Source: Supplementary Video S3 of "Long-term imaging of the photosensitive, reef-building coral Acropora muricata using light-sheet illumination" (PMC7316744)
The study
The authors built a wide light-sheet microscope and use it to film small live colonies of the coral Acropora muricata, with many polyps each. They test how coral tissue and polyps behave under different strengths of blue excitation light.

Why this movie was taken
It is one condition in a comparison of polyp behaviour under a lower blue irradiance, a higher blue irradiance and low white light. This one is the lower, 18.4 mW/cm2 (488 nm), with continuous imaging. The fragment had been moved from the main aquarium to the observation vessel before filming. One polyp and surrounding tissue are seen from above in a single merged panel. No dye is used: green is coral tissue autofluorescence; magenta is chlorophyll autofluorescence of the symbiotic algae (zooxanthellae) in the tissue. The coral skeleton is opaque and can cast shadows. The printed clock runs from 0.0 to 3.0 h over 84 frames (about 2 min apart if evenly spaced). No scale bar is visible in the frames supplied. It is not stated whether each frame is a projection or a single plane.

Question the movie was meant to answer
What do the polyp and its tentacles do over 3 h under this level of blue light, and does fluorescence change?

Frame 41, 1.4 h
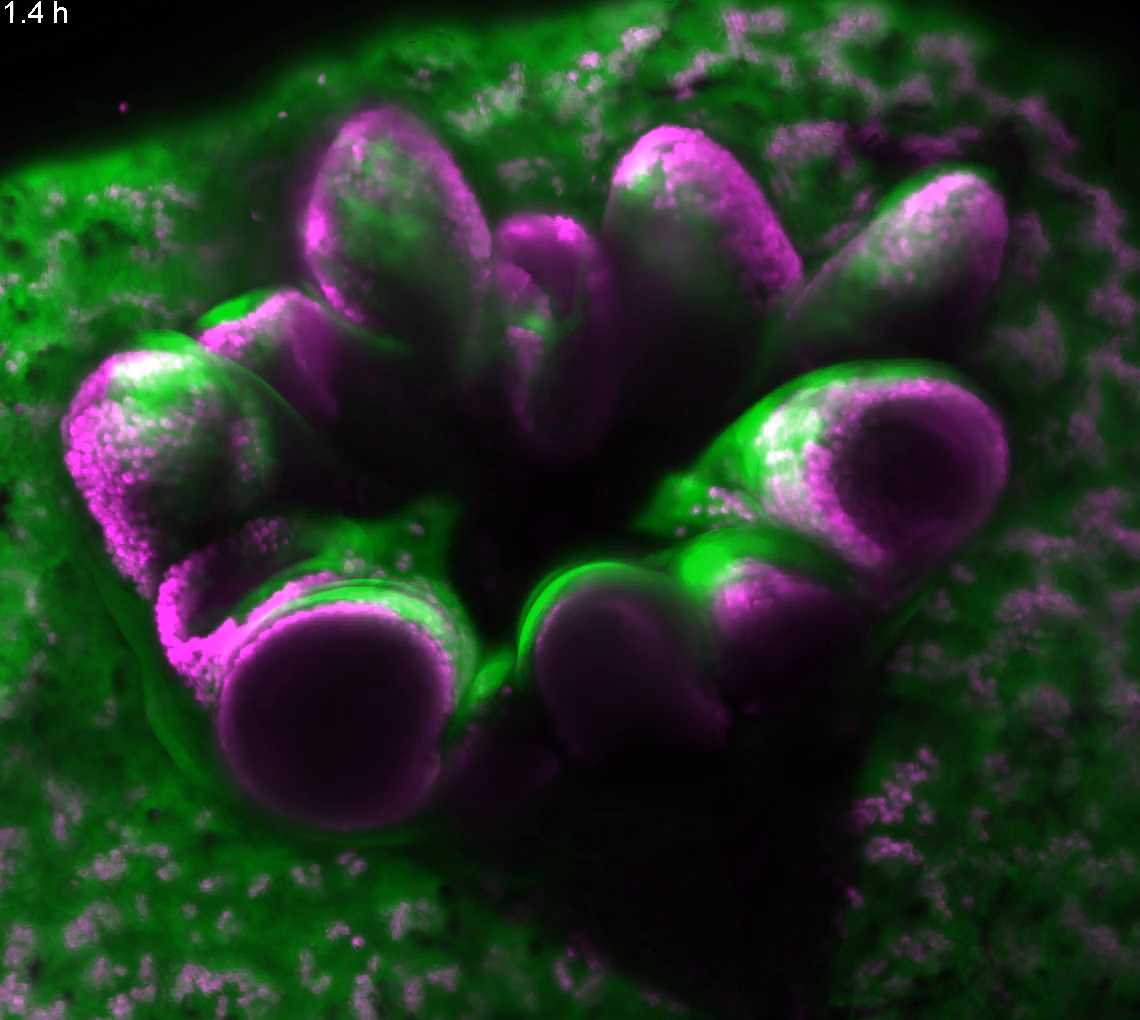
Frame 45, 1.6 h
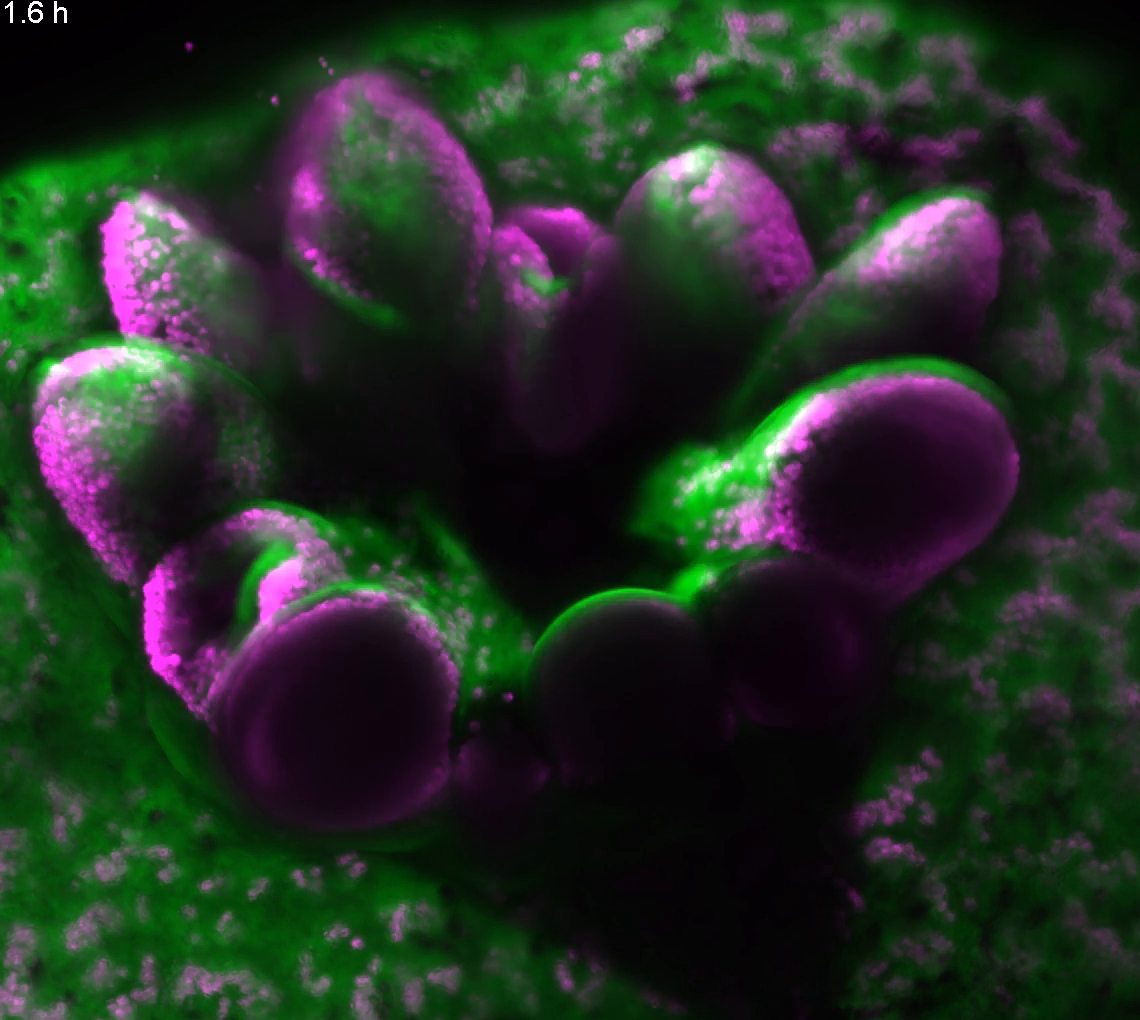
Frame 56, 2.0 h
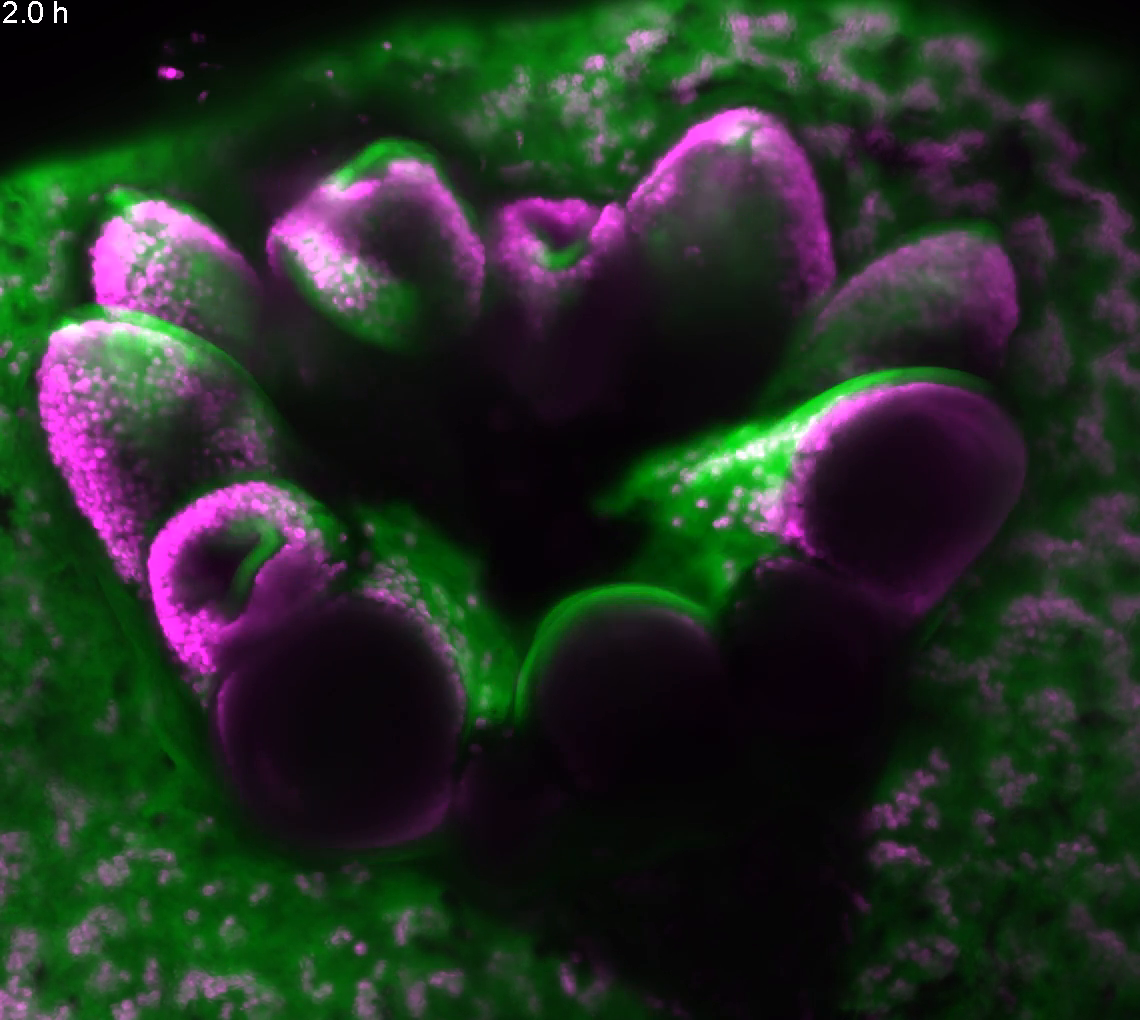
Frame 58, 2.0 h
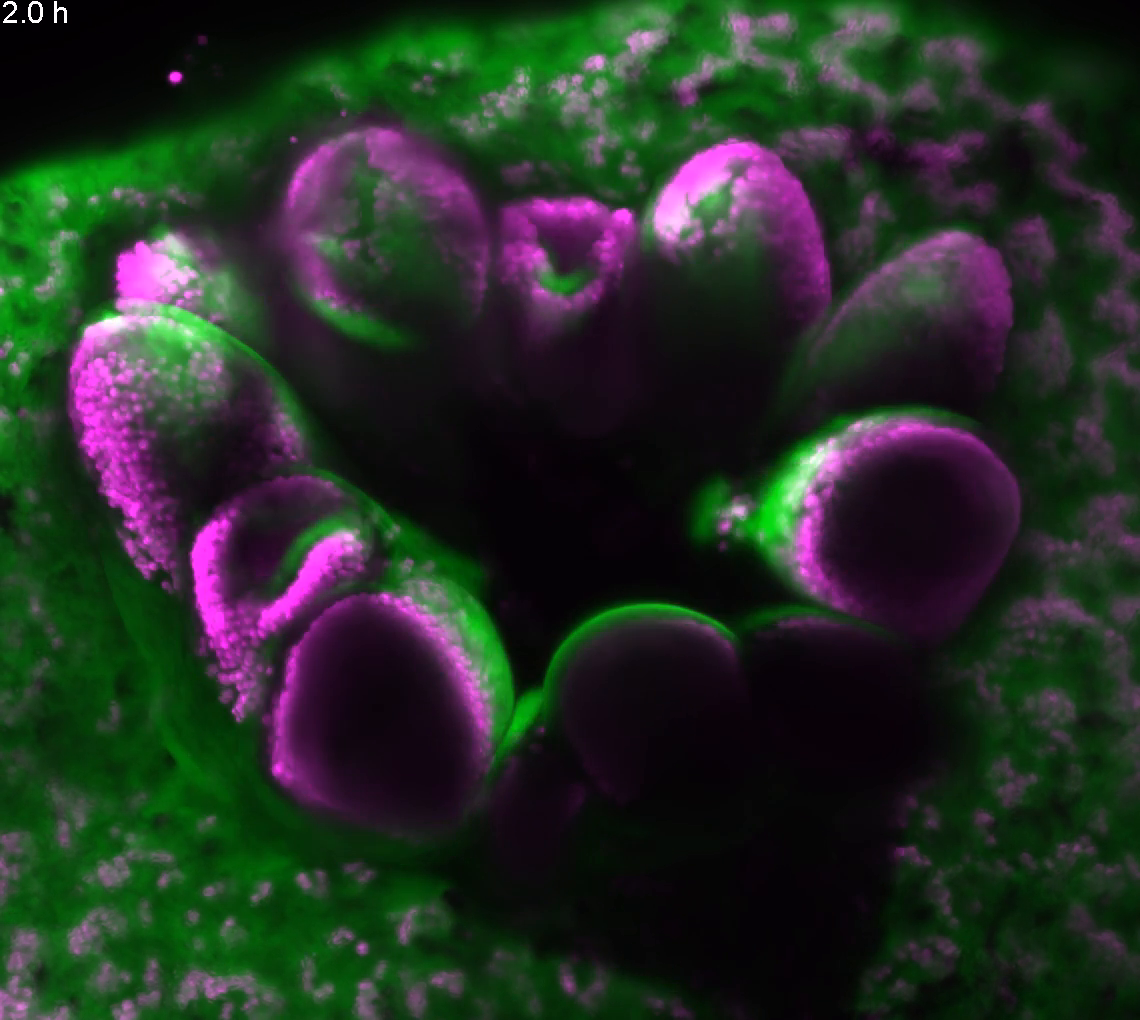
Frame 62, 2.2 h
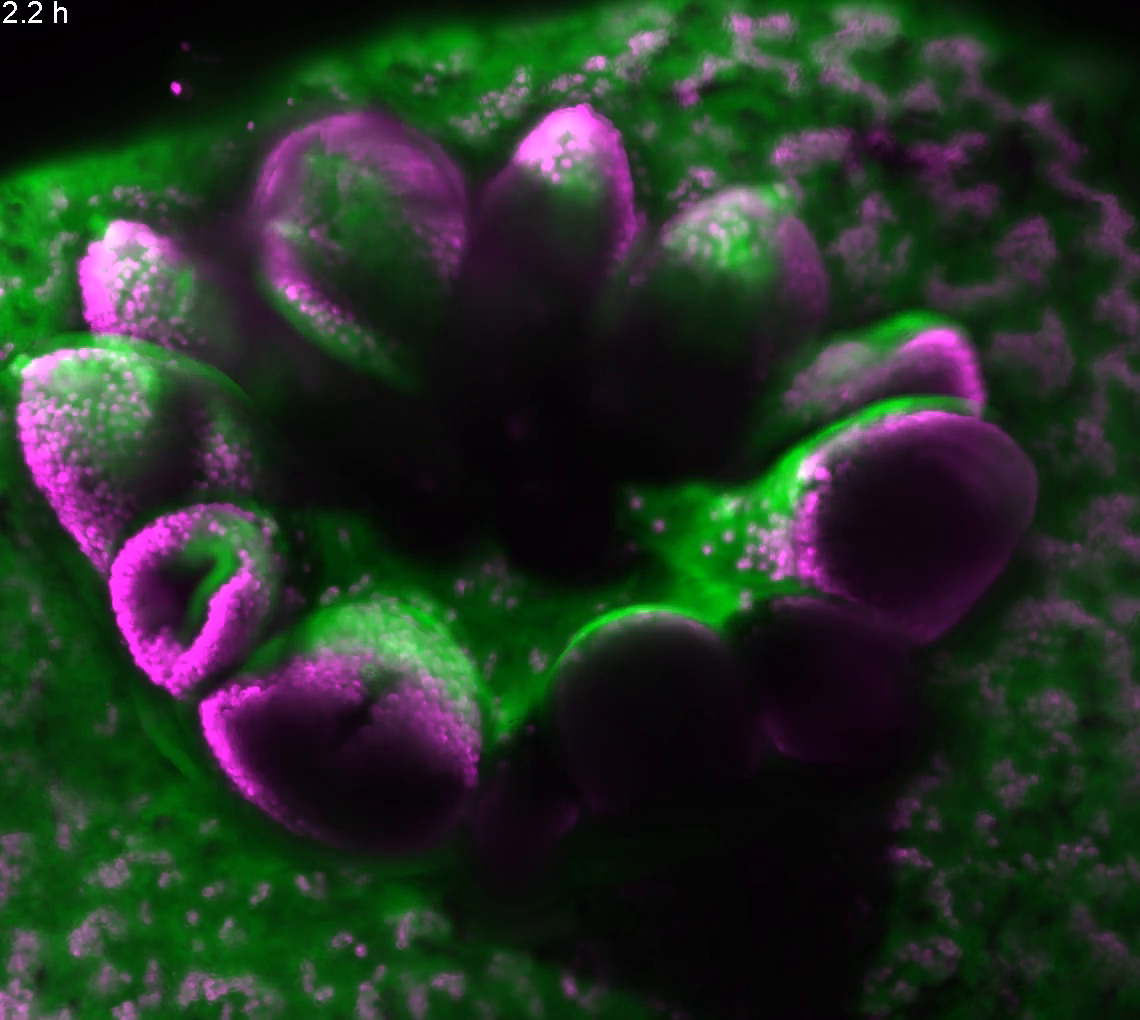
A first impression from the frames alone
Late-deploying tentacles each come out during or just after a partial contraction of the polyp. Seen: the first small tentacle changes from a folded strip to an extended cone between about frames 41 and 45, after the 1.4 h contraction. The notched one becomes a smooth cone between frames 58 and 62, after the 2.0 h contraction. The dimpled one loses its hollow between frames 73 and 77, around the 2.6 h contraction. Inference: contractions may do hydraulic work, squeezing gastric fluid into tentacles that are still infolded, so the 'interruptions' could help finish the opening. Against this, contractions are frequent enough for chance overlap, the third hollow faded gradually and a hollow is back at 3.0 h.

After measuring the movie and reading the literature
Coral tentacles pop out near polyp twitches
In one opening coral polyp, two of three late tucked-in tentacles flipped out within minutes near small shape dips, but such dips are so frequent, and other tentacles opened so readily without one, that the movie cannot show that contraction pushed them out.

The decisive tests are missing: many polyps, eversions scored blind against shuffled contraction times, and a marker of fluid. What follows concerns one polyp, plus unblinded examples from a second.

As this Acropora polyp opens, its tentacles do not come out together. The reader noted three late ones that each deploy during or just after a partial contraction, and asked whether contraction does hydraulic work.

Two of the three deployments are real and abrupt. The tentacle tucked behind two larger ones is a folded strip at frame 41 and a cone at 43. The notched central tentacle keeps its V-shaped infold to 58, leans inward and opens, and has turned out by 61. Both appear as single-frame steps in radial kymographs. The third is not an event: its hollow narrows slowly over frames 51-79 and returns at 84.

The link to contraction is weak. Crown area recovers the visible contraction at frame 19 (-24%) but shows only about 6% and 2% dips near the two abrupt deployments; for the notched tentacle it has no minimum at any threshold. The left edge of the polyp does dip near all three, yet edges in different sectors barely agree, so some dips may be one tentacle moving. At thresholds that score three of three, 54-63% of frames would count as 'during or just after', giving three hits by chance 16-25% of the time. Stricter thresholds lose hits. Two right-hand tentacles come out in frames 15-18 while the polyp simply expands. At the strongest contraction none of the two folded tentacles everts, and a neighbour that was full shows a hollow.

The high-irradiance movie keeps the idea alive. An infolded ring present in frames 24-45 is gone after the dip at 46, and a folded strip seen in 80-98 becomes a full tentacle across the contraction at 99. That is two of five large dips; the rest were not scored, the strip outlasted the dip at 89, and other tentacles there unroll before the dip at 46. White light does not resolve the folds, and three movies were only sampled.

My best reading is staggered inflation in a frequently twitching polyp. Release of a wedged tentacle is at least as plausible as fluid being pumped in. Neither mechanism is seen.

The source paper, the only paper I opened, gives half-hourly tip-to-tip area, which hides these events. Muscle-driven hydraulics in cnidarians is a known idea (abstract only). What remains new is a description of when single tentacles turn out.

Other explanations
1. Contraction squeezes gastric fluid into infolded tentacles (about 10%). For: S5 frames 45-47 and 98-101; S3 42>43 and 60>61. Against: S3 frame 19; tentacles shorten or dimple in the strong contractions. Untested: fluid movement.
2. Mechanical release (about 15%): neighbours shrink and free a wedged tentacle, which fills on re-expansion. For: tentacle 1 lay behind two larger ones and emerged between them; S5 tentacles appear in re-expansion. Against: tentacle 2 was in plain view and flips rather than sliding out. Untested.
3. Imaging artefact (about 5%): against it, the new shapes of tentacles 1 and 2 persist for tens of frames. Shadowing does hide the lower right.
4. Light stress as the trigger of contractions (about 5% as the main account): not separable. The white-light polyp also shows a dip (S4 frame 43), not checked by eye.

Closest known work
Opened: only PMC7316744, the source. Same movie, tip-polygon area only; what is left as new is the timing of single-tentacle eversion.
Abstracts only, not opened: PMC13089338 (Nematostella, muscular hydraulics and pressure release by an aboral valve; shares the idea of muscle acting on cavity pressure, no tentacle eversion); PMC7287070 (neuropeptides and polyp contraction in the coral Euphyllia; no tentacle filling); PMC4659590 (stolon pulsation and gastrovascular flow in a hydroid). Title and abstract searches found nothing closer, which is weak evidence of absence.

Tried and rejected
Optical flow showed outward motion at 18>19, where the polyp visibly contracts; it failed its positive control and was dropped. Combined edge traces missed frame 19 in the combined minima list and were spoilt by static patches and shadow on the right; sectors correlated poorly. Area has static-patch errors at 280-310 deg and contains the eversion steps themselves. S4 and S5 traces are coarse and their dips were not all checked by eye. Eversion times and S5 examples were not chosen blind.

